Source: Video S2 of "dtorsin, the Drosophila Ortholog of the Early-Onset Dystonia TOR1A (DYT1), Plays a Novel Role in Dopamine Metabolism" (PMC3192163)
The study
The authors delete dtorsin, the only fly counterpart of the human dystonia gene TOR1A, by replacing its coding sequence with a white+ marker gene, and examine the mutant flies and larvae.

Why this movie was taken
It is one of two example recordings from the larval locomotion assay; the other shows a wild type (y w) larva. Here a single wandering third instar male larva, y w dtorsinKO13/Y (no functional dtorsin), is on 0.7% agarose in a 100 mm Petri dish over an evenly lit light box, without obvious sensory cues. It was placed at the centre and given 30 s to recover from handling. Plain transmitted light through a stereomicroscope, one panel, no fluorescent marker; the green-yellow tint is not a reporter. The assay records 60 s at room temperature. No clock or scale bar is visible in the frames supplied. Larvae crawl by waves of muscle contraction passing along the body segments; one wave is one stride.

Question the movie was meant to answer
How does a larva without dtorsin crawl on a flat, featureless surface, in its strides and its path?

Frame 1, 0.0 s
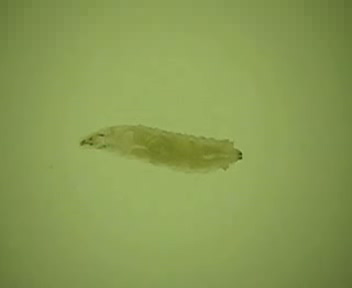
This larva crawls as a muscular, fluid-filled tube. Body-wall muscles squeeze a hydrostatic skeleton, and in normal larvae, circuits in the ventral nerve cord fire segmental motor neurons in tail-to-head sequence during forward crawling. Each wave lifts and advances the segments in turn, while ventral denticles and the mouth hooks grip the agar. The brain and thoracic circuits add pauses, head sweeps and turns. Torsins are AAA+ family proteins of the ER and nuclear envelope; this male lacks the only fly version, so the assay asks whether the wave rhythm, its propagation or the choice of direction suffers when no cue guides the path.

The head is the tapered end, where the sclerotized mouth hooks and feeding skeleton show dark through transparent cuticle; the paired marks just behind may include the anterior spiracles. Dark posterior spiracles mark the tail, and gut and fat body probably make the trunk more opaque. The larva holds its head extended with only a slight bend, so it is not in a sharp turn. The broad, ridged rear segments suggest shortening there, perhaps as a forward wave begins, but cuticle folds in a resting larva could look similar. One frame cannot show whether it is moving, or any defect.

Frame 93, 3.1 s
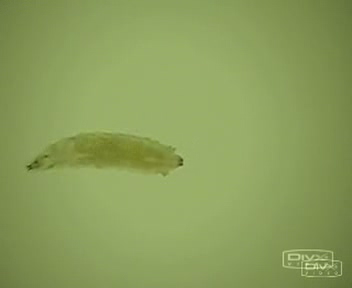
The larva crawls forward in repeated strides, so without dtorsin its motor circuits can still produce forward locomotion. Over 3.1 s it advances roughly a third of a body length. The posterior spiracles move in bursts separated by near-pauses, about once per second, giving about three strides. In the first half second the tail moves up while the head stays put, shortening the body; head and tail then advance together before the body shortens again. This fits rear segments pulling in and the fluid-filled body carrying the push forward, though the wave itself cannot be followed through individual segments.

Its path also begins to curve: the head shifts gently from side to side, then bends toward one flank as the trunk arcs behind it, probably through stronger contraction on the inner side. Crawling continues without a prolonged stop. The rear projections persist through every phase, so they are probably fixed tail anatomy and not the sign of an approaching wave I suggested earlier. Whether this pace is reduced needs the y w comparison.

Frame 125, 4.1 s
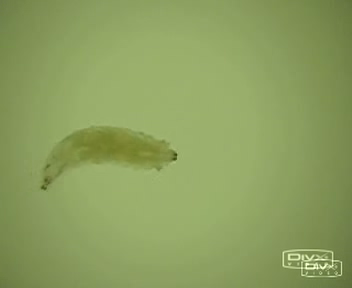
The larva breaks off its steady forward strides and begins to turn. The tail makes only one small step at the start, then stays almost in place, while the head and thorax do most of the moving. The head first draws back toward the trunk and bends to the flank it was already favouring. After a short hold it thrusts out obliquely around 3.9 s, then pulls back again while the front half of the trunk bows outward into a clear arc.

In normal larvae, the switch from crawling to turning comes when the peristaltic wave gives way to one-sided contraction of the longitudinal muscles in the thorax and front abdomen, with the pressurized body fluid extending the head. The same probably happens here, so this mutant can suspend its strides and bend asymmetrically without dtorsin. Wild type larvae also pause and sweep the head without cues, so one turn is no defect; its frequency is what matters. Whether the body will follow the new heading is not yet visible.

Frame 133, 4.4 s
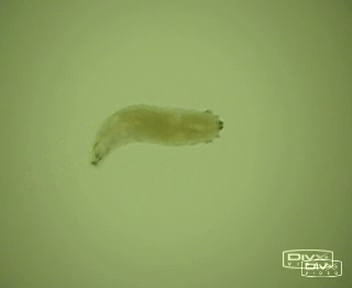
The larva holds its turn while the bend concentrates in its front part. At 4.1 s the whole body forms one broad arc. By 4.4 s the rear half has straightened, and the head and thorax angle sharply toward the same flank, with the mouth hooks drawn slightly closer to the marks behind them. One-sided contraction is therefore probably now confined mainly to the thorax and first abdominal segments, where head sweeps pivot in control larvae (last thoracic to third abdominal segment; PMC3156121).

The tail end also becomes blunter, with the posterior spiracles sitting closer among the projections. This may be the rear segments shortening at the start of a forward wave, but no wave can be followed forward yet. The larva has not leapt backward: head and tail shift together by over a third of a body length in 0.3 s, about ten times the crawling speed and with no shortening wave to drive it, so the dish was almost certainly moved.

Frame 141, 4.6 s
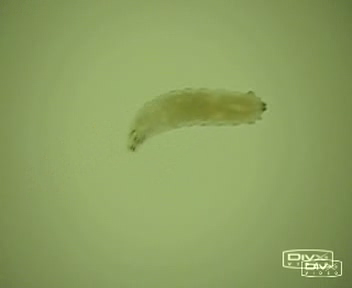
The larva keeps its head turned to the same flank and takes no visible stride, but the bend spreads back from the thorax. The kink behind the head opens into a smoother arc along the front half, and the body becomes slightly longer and slimmer. Probably some trunk muscles are relaxing while the inner flank keeps its tone; at constant fluid volume, a narrower tube must lengthen. Inner-side contraction may also be reaching farther into the abdomen, though individual muscles cannot be resolved.

This weakens my suggestion that a forward wave was starting at the tail: the rear neither shortens further nor gains on the head. Head and tail instead shift tailward together by about 0.3 body lengths in 0.2 s, several times the earlier crawling speed, so the dish is probably still being moved. This displacement says nothing about locomotion without dtorsin, and passive handling could also contribute to the small posture change.

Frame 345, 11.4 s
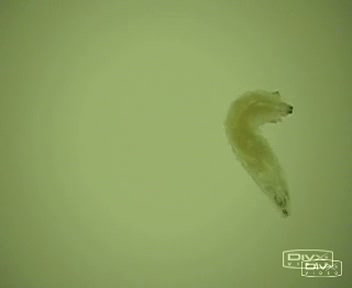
The larva tests both sides, then commits to a large turn toward the flank it first favoured. By 5.8 s its head has swung to the opposite flank, so it can bend both ways without dtorsin. It straightens by 6.9 s. Over the next half second the front draws in while midbody and tail slide rearward, the tail by about 0.15 body lengths; a backward step or further dish movement could explain this. By 8.0 s the head is bent back sharply.

From 8.0 s the tail stays nearly fixed while the head and thorax push out, ending roughly 120° from the old heading. The head advances in about seven short thrusts some 0.5 s apart, blunt between them, while the front limb lengthens, the rear limb shortens and the gut and paired pale lines, probably dorsal tracheal trunks, pass round the corner. In control larvae, peristalsis after a large head sweep tends to restart near the bend and pulls rear segments round it, shifting the asymmetric contraction rearward (PMC3156121). The same probably happens here: waves confined to the front body, twice as quick as the earlier 1 Hz strides, drag the trunk through while the tail anchors. The front trunk thus follows the head; the tail has not yet. Wild type larvae also make large turns, so no defect follows from this one.

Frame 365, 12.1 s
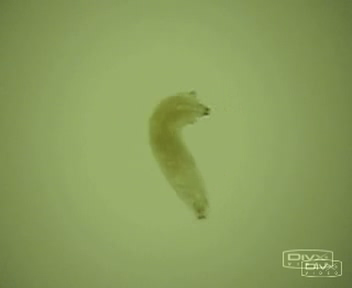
The larva holds its sharp turn and probes with its front end, without completing a stride. The head first pushes out along the new heading by 11.5 s, then slowly draws back by about as much, and the front half broadens slightly as it shortens. This fits body fluid extending a relaxed front, followed by longitudinal contraction there. The tail also creeps closer to the bend, so the rear segments are probably shortening to begin a forward wave. The change is small, however, and no contraction can be followed around the bend.

The pale lines lead to the paired posterior spiracles at the tail, supporting their identity as dorsal tracheal trunks. Head and tail shift together by about half a body length, in bursts and sideways to the new heading, so the dish was almost certainly moved again. The bend survives that movement, which suggests sustained muscle tone without dtorsin; whether the tail follows the turn remains open.

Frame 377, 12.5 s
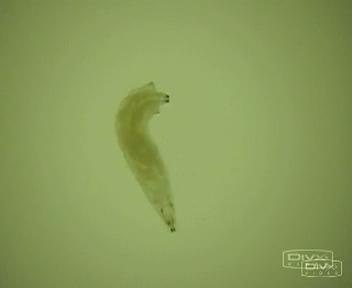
The larva ends the drawn-back phase of its probing and thrusts its head out along the new heading. The front end, blunt at 12.1 s with its dark mouthparts crowded together, lengthens and tapers through 12.4 s, then holds. The mouth hooks separate from the paired marks behind them, which now lie one on each flank, strengthening their identification as anterior spiracles. Thoracic segments have probably relaxed and unfolded as trunk muscles drive body fluid forward, adding about a quarter to the head-to-tail distance.

The tail also draws slightly nearer the outer curve of the bend, which opens a little. This supports the earlier suggestion of a forward wave, with its push now reaching the head, although no contraction can be traced between the ends and a simple head probe remains possible. The whole body shifts sideways too, probably because the dish moved. Without dtorsin the larva still extends its head quickly; the tail has not yet rounded the turn.

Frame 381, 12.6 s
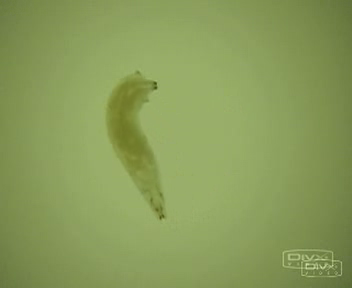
The larva holds its turn with the head still extended and takes no visible stride. The mouth hooks stay as far from the anterior spiracles as at 12.5 s, and the head-to-tail distance is essentially unchanged. Thoracic muscles have therefore not yet pulled the front back in, and body-fluid pressure probably keeps it extended while the inner flank keeps its tone.

Head and posterior spiracles shift together by about a tenth of a body length, sideways and tailward relative to the head. With no accompanying shortening, this is most likely more dish movement and not backward crawling.

The rear outline is slightly smoother and its outer projection less prominent, which could be a small change in rear-segment tension, but motion blur could do the same. The tail gains nothing on the head, so the forward wave suggested earlier gets no new support. A pause of 0.1 s is too short to point to a defect without dtorsin.

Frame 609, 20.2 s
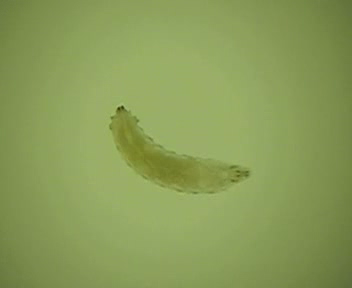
The larva completes its first turn, then starts another toward the same flank. The tail finally rounds the old bend with two small movements near 13.4 and 14.4 s, and by 15.1 s the trunk lies straight along the new heading and has lengthened. That answers the open question: without dtorsin the rear does follow the head, probably as one-sided tone is released and waves in the front body pull posterior segments forward.

By 16.4 s the head has drawn back and bent, leaving the front short and blunt. Four quick thrusts about 0.4 s apart then carry it out nearly at right angles to the trunk by 17.8 s, while the tail stays put as an anchor. At 18.4 and again at 19.4 s the tail takes a clear forward step, the first strong ones since the opening run, and the sharp bend spreads into a shallow whole-body arc. The larva has therefore probably gone from front-only waves back to complete tail-to-head strides about 1 s apart, with residual inner-flank tone.

Together, the two turns nearly reverse its direction. Repeated same-side turning may be chance or a directional bias; wild type larvae also turn repeatedly, so only the comparison can decide.

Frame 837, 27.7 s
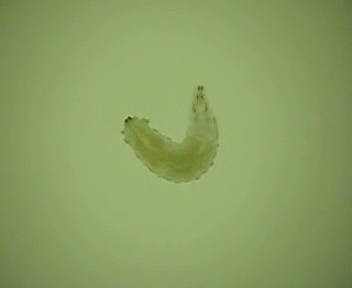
The larva resumes crawling, samples both flanks, then begins a third large turn toward the flank it has favoured throughout. Two clear tail steps at 20.7 and 21.7 s and a weak one at 22.4 s, close to the opening rate, bring the tail in behind the head. The body straightens and lengthens, a net advance of roughly a quarter body length, so forward crawling does resume after the second turn.

By 24.0 s the tail has stopped and the head bends to the opposite flank, still held there less sharply at 25.2 s. From 25.6 to 26.1 s the front draws in and the midbody slides rearward while the tail swings sideways and slightly back, much as just before the first turn; whole-body shortening or a backward step could do this, though dish movement may contribute. By 26.5 s the head has swung back, with the front short and blunt. Head and thorax then extend in quick thrusts by 27.7 s, about 130° from the rear trunk's axis, with the tail almost fixed. Contraction has probably switched from one flank to the other before body fluid extends the relaxing thorax.

Sampling the opposite flank before choosing the favoured one repeats the first turn. Without dtorsin the larva can bend both ways, so any bias probably lies in the choice of direction. Three turns could still be chance, and the tail has yet to follow this one.

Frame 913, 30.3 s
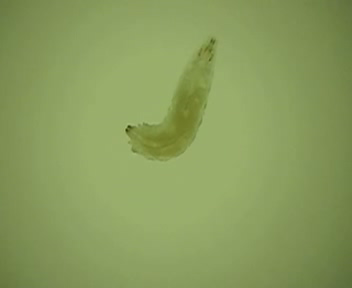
The larva turns its third head swing into a real change of course, as crawling movements of the front pull the trunk round the bend. The head gains roughly a third of a body length in bursts. Five times the front goes from blunt to long and tapered, about every 0.5 s, the same quick rhythm as in the first turn and twice the rate of the opening strides. Because each thrust brings more of the trunk through, these are probably not empty probes but short waves that begin near the bend, as control larvae use after large head sweeps (PMC3156121); a wave crossing fewer segments can plausibly repeat sooner. The contraction itself cannot be traced.

Successive segments round the bend, so the front limb lengthens, the rear limb shortens and the opaque gut moves into the front trunk. The tail shifts only slightly but swivels toward the new heading, and the kink opens to roughly a right angle. Probably one-sided contraction shifts rearward along the body as the segments that leave the bend straighten. Without dtorsin, turning and rhythmic advance can therefore be combined; the tail still has to complete the turn.

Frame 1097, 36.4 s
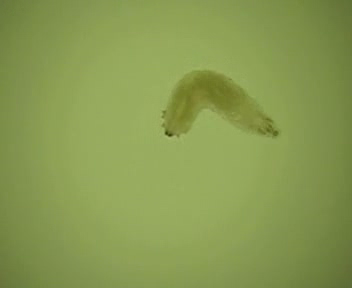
The larva finishes its third turn, then makes its first large turn toward the opposite flank. Tail steps near 31.3 and 32.1 s bring the rear in behind the head, and by 32.3 s the trunk lies straight, so the rear follows this turn too, probably as one-sided abdominal tone relaxes and the rear segments pull in.

The tail then stalls for about 3.5 s, while the front is partly out of view until 33.8 s. By 34.3 s the head has bent sharply to the less-used side, with the thorax short and blunt. It thrusts out at 34.6, 35.3 and 35.7 s, reaching about 120° from the rear trunk's axis. By 36.4 s the bend reaches midbody, the gut is rounding it and the tail makes small forward movements. Contraction has probably switched flanks, and quick waves in the front body are again pulling the trunk round before the tail takes a full stride.

This weakens the directional bias I suggested: without dtorsin, the larva can commit its trunk to either side. Frequent turning now stands out more, but judging it still requires the y w larva.

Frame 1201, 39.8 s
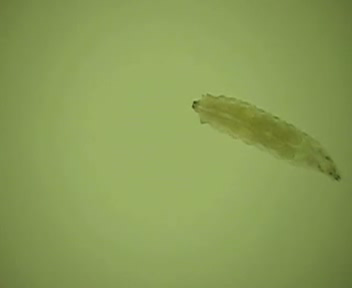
The larva completes its fourth turn by crawling out of it, so its rear follows on this less-used side as it did on the other. The mid-body bend of 36.4 s moves back toward the tail and opens as the gut-filled trunk passes round it. By 39.3 s the body is nearly straight, with the tracheal trunks lined up behind the new heading. One-sided tone has probably eased from front to rear while symmetric contraction pulled the tail in.

The head gains about half a body length in thrusts near 36.5, 36.9, 37.7, 38.5 and 39.7 s, with a blunt, shortened front between them. After the first pair the rhythm slows from the quick 0.5 s of the turn to about 0.8–1.2 s, and the tail, which advances a quarter of a body length, steps clearly at 36.8, 39.0 and 39.8 s. This fits a return from short waves in the front body to complete strides in which the rear segments take part. In the last half second the front lengthens, slims and bends again toward the flank of this turn, while the tail still moves forward. That further weakens the directional bias and shows bending combined with advance without dtorsin; whether it becomes another turn is open.

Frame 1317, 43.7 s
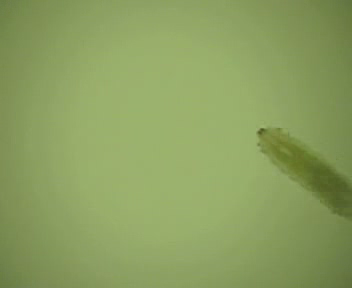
The larva settles into forward crawling, and its latest bend becomes only a mild change of course, so the visible part of the body makes no fifth large turn. The front shortens and extends at about 40.5 and 40.9 s before the head passes out of view. The tail then carries the record: it takes three strong steps, peaking near 40.9, 41.9 and 42.7 s, pausing between them. A smaller one follows at 43.4 s, and it has stopped advancing by 43.7 s. Rear segments have probably contracted and pulled in once per step to start each wave, but the waves remain unseen farther forward.

The rear trunk swings some 10° toward the earlier head direction, as if one-sided tone is easing while it follows.

The tail covers about half a body length in 3.7 s, at or slightly above the opening pace, and its steps again come about 0.9 s apart. Without dtorsin, the crawling rhythm therefore recovers fully after repeated turns; what is lost between runs is time spent with the tail still.

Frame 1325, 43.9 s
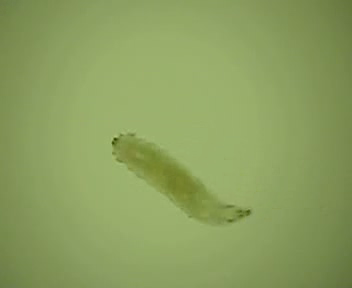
The larva turns out to have its head already bent and extended, so its tail stop at 43.7 s probably belonged to another pause and head swing. With the front back in view, the thorax points about 60° off the trunk axis; it looks long and tapered, the mouth hooks well ahead of the anterior spiracles. One-sided contraction at the thorax–abdomen junction is probably holding this bend while body fluid keeps the front extended. Its onset was hidden, and the head-to-tail distance barely changes from 43.8 to 43.9 s, so this is a held posture. My "mild change of course" therefore described only the rear; a fifth turn may have begun.

The tail becomes slightly blunter and broader, perhaps as rear segments start to contract, but one brief change cannot establish a wave. Tail and trunk shift rearward by nearly a body length in 0.2 s, far faster than crawling, so the dish was almost certainly moved. Without dtorsin, the larva keeps its bend through that movement.

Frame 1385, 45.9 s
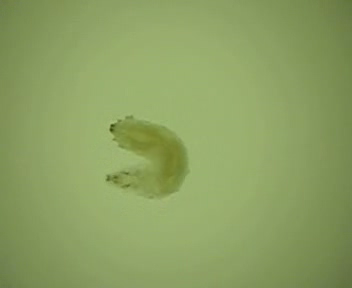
The larva abandons the head swing it was holding and makes a fifth large bend, toward the opposite flank. By 44.3 s it has drawn its front in, short and blunt, nearly in line with the trunk. The head then sweeps across and round by about 45.3 s, and by 45.9 s it points almost back toward the tail. One-sided contraction has probably switched flanks at the thorax, then recruited abdominal segments, as the bend deepens into midbody and the gut curves with it.

The head also extends, draws back with the mouthparts crowded at 45.6 s, and extends again. This fits body fluid refilling a relaxing thorax, but not necessarily complete waves. The tail stays almost in place as an anchor until a small late shift of most of the body, perhaps dish movement.

So the posture at 43.9 s was a rejected probe, not the start of this turn. Sampling one side before committing to the other recurs without dtorsin; whether the rear follows is open.

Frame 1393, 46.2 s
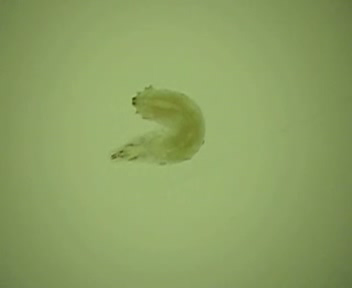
The larva holds its fifth large bend and makes another quick head probe without visibly bringing its tail round. By 46.0 s the front has become blunt, with the mouthparts crowded between the anterior spiracles. By 46.2 s it is long and tapered again, the mouth hooks well ahead and reaching farther past the tail than at 45.9 s. Thoracic muscles probably pull the front in, then relax as body fluid refills it; brief lifting of the head off the agar could also foreshorten it.

With the earlier draw-back at 45.6 s, the front has retracted twice in about 0.4 s, faster than the roughly 1 Hz crawling strides. That supports probing over complete peristaltic waves, and means front extension alone is a poor stride count.

The tail and midbody shift together, sideways to the head's heading, so dish movement is likelier than crawling. The persistent bend suggests sustained inner-flank tone; whether the rear follows remains open.

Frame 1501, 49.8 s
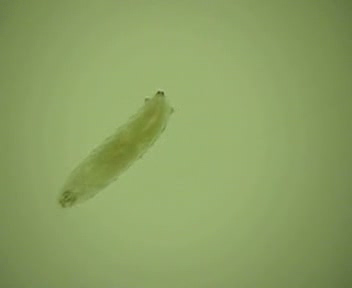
The larva crawls out of its fifth large bend, and this time the rear follows. The hairpin opens to roughly a right angle by 48.0 s, a shallow arc confined to the rear third by 48.6 s, and a nearly straight body by 49.8 s. The gut-filled trunk rounds the bend, and the posterior spiracles swing into line, mostly sideways. One-sided contraction is therefore probably moving rearward and easing as waves pull segment after segment round the corner, the way control larvae straighten after a turn (PMC3156121).

The head gains nearly half a body length, thrusting near 46.7, 47.4, 48.2 and 49.1 s while long and tapered and stalling when blunt with the mouthparts crowded. This fits alternating thoracic extension and contraction, now with net progress, unlike the probes before 46.2 s. The interval between main thrusts is about 0.8 s, back near the crawling rhythm, and the tail takes its first visible step at 49.2 s.

The head also veers slightly away from the inner flank, so unbending gives back some of the turn. Without dtorsin, every large turn so far has ended with the trunk realigned, so following through is not visibly impaired. Turn frequency still needs the y w comparison.

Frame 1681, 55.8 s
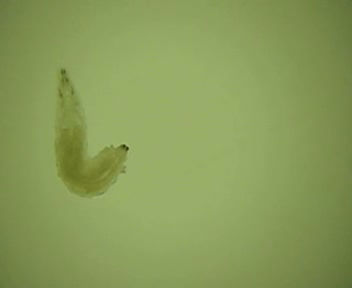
The larva crawls for about 2 s, then stops its tail and begins a sixth large turn. By 51.8 s the tail has advanced about 0.4 body lengths in three steps, near 50.0, 50.7 and 51.6 s. That is about one and a half times the opening pace, although dish movement could contribute. The head gains slightly more, and by 52.8 s the body is about a sixth longer than at 49.8 s, its blunt front now tapered, probably as body fluid fills relaxing thoracic segments.

The head first leans mildly toward one flank. By 53.2 s the front has drawn in, with a slight rearward slip of the tail, and by 53.8 s the head has swung sharply to the other flank, also the inner flank of the fifth turn. It then thrusts about every 0.5 s, from 54.1 to 55.7 s, as the front limb lengthens and the rear limb shortens: the bend passes from the front third into the rear half, with gut and tracheal trunks following it. As in the earlier turns, short waves in the front body are probably pulling the trunk round while the tail anchors.

Without dtorsin, brisk crawling with complete strides and large turns without them thus alternate; the rear has yet to follow, and only y w can show whether turning is excessive.

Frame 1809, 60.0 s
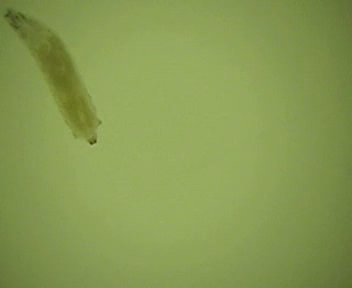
The larva completes its sixth large turn by crawling out of it, then probes both flanks as its tail starts stepping again. The bend passes back through the gut-filled abdomen and opens. By 57.9 s only the tail tip still curves inward, and by 59.3 s the body is nearly straight. One-sided tone is therefore probably easing from front to rear, as in earlier turns, while the advancing front draws the abdomen in.

From 58.1 s the thorax bends back toward the inner flank, and it is still bent when the tail takes a full step at 58.6 s, swinging into line by nearly a tenth of a body length. By 59.3 s the head is blunt and realigned, and by 60.0 s it extends some 35° toward the opposite flank while the tail takes its largest step. This suggests a switch of thoracic tone between sides as forward peristalsis resumes, with strides just over 1 s apart, though no wave is traceable.

Without dtorsin, all six large turns over the minute ended with the rear realigned, and each run returned to a stride about every second. Coordination along the body is thus broadly intact. The tail took only about 25 forward steps in the whole minute, because it stood nearly still through most of each turn.

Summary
The larva crawls as a fluid-filled muscular tube. Segmental waves of contraction normally carry the body forward, while one-sided contraction of the front segments bends it into a new heading. Without dtorsin, this larva opens with about three strides in 3.1 s, then stalls its tail and bends its head. It makes six large turns, developing at about 7–15, 16–20, 26–32, 34–39, 45–50 and 53–59 s. In each, the tail largely anchors while the front extends, usually in quick thrusts about 0.5 s apart. The bend then shifts toward the rear as gut and tracheal trunks are drawn round it, and the tail finally swings into line. In control larvae, waves that restart near a large bend pull the rear round in the same way (PMC3156121). Forward crawling returns between several turns, notably at 20–23, 40–43 and 50–52 s, with tail steps about 0.8–1 s apart. At 60.0 s the larva is advancing again, with its head slightly turned. Muscles, neurons and waves were not imaged directly, so their roles are inferred from posture.

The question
Without dtorsin, this larva still makes well-formed forward strides, about one per second whenever it runs, and can bend to either flank. What is reduced is the number of strides: its tail takes only about 25 forward steps in the minute, and is nearly still for about 60% of it. The companion y w larva, measured the same way, takes roughly 50–60, also about 0.9 s apart, and its tail is nearly still for about 12%. The path differs as much. The mutant is broken off by pauses, head swings and sharp turns (11.4, 27.7, 36.4, 45.9, 53.8 s), bending up to about 160°, whereas the y w larva never bends beyond about 45° and turns by gentle curves. The mutant's rear realigns after each turn (15.1, 32.3, 39.3, 49.8, 59.3 s), so coordination along the body is broadly intact. This points to frequent interruption of crawling and not to a slow wave rhythm. One larva of each genotype proves nothing alone, but a later study reports 22.9 contraction cycles per minute in dtorsin-null males against 55.2 in wild type, rescued by neuronal torsin expression and at least partly by dopamine feeding (PMC4434810). Repeated dish movement prevents reconstruction of net path, and could hide a few steps.

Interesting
1. The first three large turns go to one flank and the last three to the other. Turn direction may persist over tens of seconds, but six turns could easily cluster by chance. Low confidence; test run lengths in many untouched y w, mutant and genomic-rescue larvae.

2. The head often samples one flank before the trunk commits to the other (5.8, 24.0 and 43.9 s, weakly before the sixth turn), and the front then draws in, often with a slight rearward slip of the body (7.0, 26.0, 53.2 s). Control larvae also reject head sweeps (PMC3156121), so the sampling probably reflects normal choice. Moderate confidence in the pattern, low in any link to dtorsin, since dish movement could cause some of the slips; score accepted and rejected sweeps and backward steps blind to genotype.

3. In most of the large turns the front thrusts at about 2 Hz while the tail stands still, twice the rate of complete strides. Waves starting near the bend cross fewer segments and may repeat sooner, or thoracic circuits may drive probing separately. Counting front movements would therefore make this larva look nearly as active as y w, while counting tail steps shows the deficit. High confidence in the rhythm, low in the mechanism; test with calcium imaging of segmental muscles in turning mutant and y w larvae on a stationary dish.

